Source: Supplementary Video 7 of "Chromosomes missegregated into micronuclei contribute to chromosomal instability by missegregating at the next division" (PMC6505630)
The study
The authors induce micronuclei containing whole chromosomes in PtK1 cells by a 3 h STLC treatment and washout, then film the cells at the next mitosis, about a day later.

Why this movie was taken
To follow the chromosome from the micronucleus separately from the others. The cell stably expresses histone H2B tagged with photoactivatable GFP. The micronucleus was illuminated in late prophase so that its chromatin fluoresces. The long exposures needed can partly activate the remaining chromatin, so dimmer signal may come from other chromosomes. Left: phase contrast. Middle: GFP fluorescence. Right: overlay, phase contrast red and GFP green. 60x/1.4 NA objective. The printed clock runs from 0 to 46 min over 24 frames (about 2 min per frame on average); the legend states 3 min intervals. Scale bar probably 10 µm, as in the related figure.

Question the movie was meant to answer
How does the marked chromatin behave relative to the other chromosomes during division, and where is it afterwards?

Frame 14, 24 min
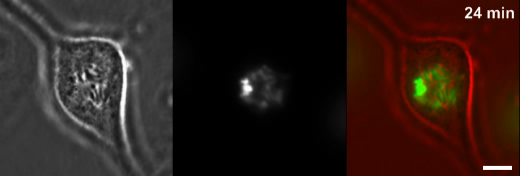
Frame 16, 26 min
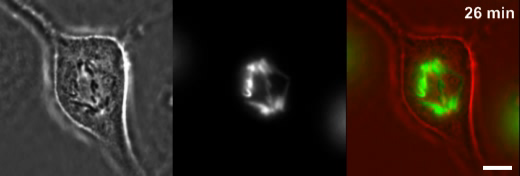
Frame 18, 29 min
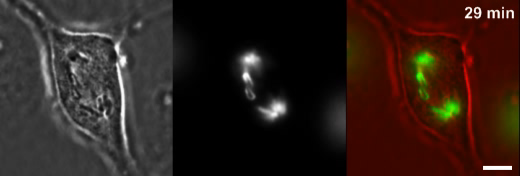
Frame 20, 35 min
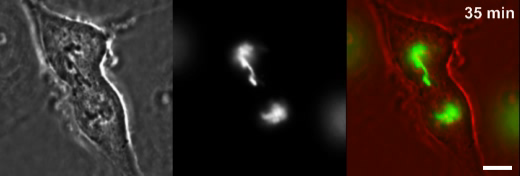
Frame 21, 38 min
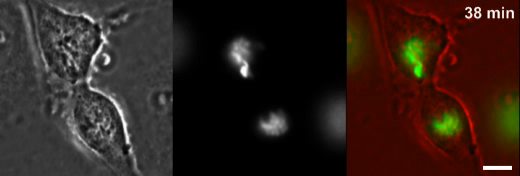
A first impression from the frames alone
The two lagging chromatids move in lockstep toward one pole, as if tied together at their arm tips. Frames: between 29 and 32 min both bends move about 2.5 µm toward the same group (my rough estimate, 10 µm bar assumed). Their separation stays near 8 µm and their arm ends stay in contact or nearly so. The far chromatid therefore reverses without the pair closing up. Established: poleward-pulled sisters should keep parting, and elastic connections between separating arm ends have been described in a range of animal cells. Inference: a persistent tip-to-tip link, such as residual cohesion, catenation, under-replicated DNA or an elastic tether, makes the pair one mechanical unit, so the better-attached sister tows the other. Co-segregation would then need only one weak kinetochore plus a link, not both sisters attached to the same pole. Merotelic attachment of the far kinetochore, or drift of the whole midzone, could give the same motion.

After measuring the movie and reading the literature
Two lagging sister chromatids briefly move together
In one dividing cell, two separated copies of a chromosome that came from a micronucleus moved equally far toward one side during one 3-minute interval, the rear copy travelling arms-first, which would fit copies still joined at an arm, but cell movement or faulty spindle attachment was not ruled out.

When sister chromatids part in anaphase, each should be drawn by its centromere to its own pole, arms trailing. Here a chromosome that spent the previous interphase in a micronucleus splits into two V-shaped sisters whose bends point to opposite poles, yet both finish in one daughter cell. The paper reports that outcome and calls the behaviour nondisjunction. The question is how the second sister came to turn back. The deciding tests, microtubule and kinetochore labels and a cut at the junction, cannot be run on this movie.

The observation holds for what it claims: 1 interval in 1 cell. Between 29 and 32 min both bends move 2.6 µm upward and stay 8.4 µm apart; patch matching gives 8 px for each. A neighbouring nucleus and the lower chromosome group hardly move. From the spindle midpoint, the far bend goes 2.7 µm toward the lower group, then returns to 0.95, 0.45 and finally -5.1 µm. In the other 2 of 3 measurable intervals the spacing grew, 6.6 to 8.4 and 8.4 to 9.4 µm. The pair is not a rod.

The most informative feature is shape. The far chromatid moves up while its bend still faces down, so its arms lead. I infer force on the arms. One arm pair has parted by 32 min while the other seems in contact, and at 35 min a continuous thread joins near chromatid and far body. One surviving arm link explains this simply. But with arms 1.15 µm wide, a gap of 0.5-0.7 µm would be hidden at 29-32 min, and the later thread could be one long arm.

Two rivals remain. The upper group moves about 5 px the same way and the whole frame registers 4.9 px, so carriage may supply two thirds of the motion; the furrow may push after 35 min. Mis-attachment is plausible because these chromosomes can load Hec1 late. Tip contact alone is ordinary: another pair touches at 26 min, then separates.

None of 5 other movies repeats it, mostly because arms are not resolved.

The mechanism is known in kind. A bridge study that included PtK1 cells suggested linked chromatids can enter one daughter, and rarely one half dragging the other. Tethered sisters co-segregate in 53BP1-depleted cells, and elastic arm tethers are described in PtK cells. What remains new is the tracked, arms-first reversal of one micronuclear sister; towing by a link is a hypothesis.

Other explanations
1. Carriage by cytoplasm or the elongating half-spindle, later the furrow (about 25% as main cause). For: the upper group moves 5 px and the whole-frame shift is 4.9 px the same way; at 38 min the furrow lies just below the far chromatid. Against: the pair moves 2-3 px farther than the upper group, and the far bend first moved away from it. Cytoplasmic flow itself could not be measured.

2. Merotelic or syntelic attachment of the far kinetochore (about 22%). For: micronuclei come from merotelic laggards, and micronuclear kinetochores can load Hec1 late; a faint spur beside the far chromatid at 35 min, 8-19 grey levels against about 240, is unexplained. Against: the bend faces the lower pole at 29-32 min. Untested, as microtubules were not imaged; can act together with a link.

3. Stage drift, duplicate frame or display scaling (about 3%). Neighbour nucleus, lower group and frame differences speak against it. Brightness is rescaled frame by frame, so intensities were compared only within frames.

4. Ordinary late arm parting. Another chromatid pair on the right meets at the tips at 26 min, signal 17-20, and the connection is gone by 27-29 min. Tip contact alone is therefore ordinary.

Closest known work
NEAREST: PMC4718638 (opened in passages), chromosome bridges in PtK1, HeLa and vHMEC. Same: linked chromatids stay near the equator and may enter one daughter nucleus or a micronucleus; rarely an unattached half is suggested to be dragged to the other pole by the attached half. Differs: bridges from bleomycin or telomere dysfunction, not micronuclear sisters.

PMC5813243 (opened in passages), 53BP1-depleted cancer cells. Same: tethered lagging sister pairs co-segregate to one daughter in live imaging. Differs: ruptured chromatids held at centromeres by ultrafine bridges.

PMC10435969 (opened in passages). Same: reviews elastic telomere tethers, including PtK cells, that draw cut arm fragments backward, with elasticity falling above about 5-7 µm. Differs: its own data are tomography of crane-fly meiosis; cut fragments, not a whole chromatid.

PMC4686863 (opened in passages): PICH loss with topoisomerase II inhibition gives sister nondisjunction; no towing in the passages seen.

PMC2938479 (abstract opening only): residual cohesion stretches arms in yeast anaphase.

LEFT AS NEW: only the tracked out-and-back, arms-first path of one sister of a micronuclear chromosome, in 1 cell.

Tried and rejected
Constant pair length as a rigid link: rejected, separation is 6.6, 8.4, 8.4, 9.4 µm. Tip contact as special to this chromosome: rejected, another pair shows it at 26 min. Cortex and cytoplasm tracking: many matches hit the search edge, unusable as a flow measure. Repeat in Video 6: arms not resolved. Video 8 sampled coarsely, nothing on this question. Thread at 35 min as proof of joining at 29-32 min: later frame, could be one long arm.

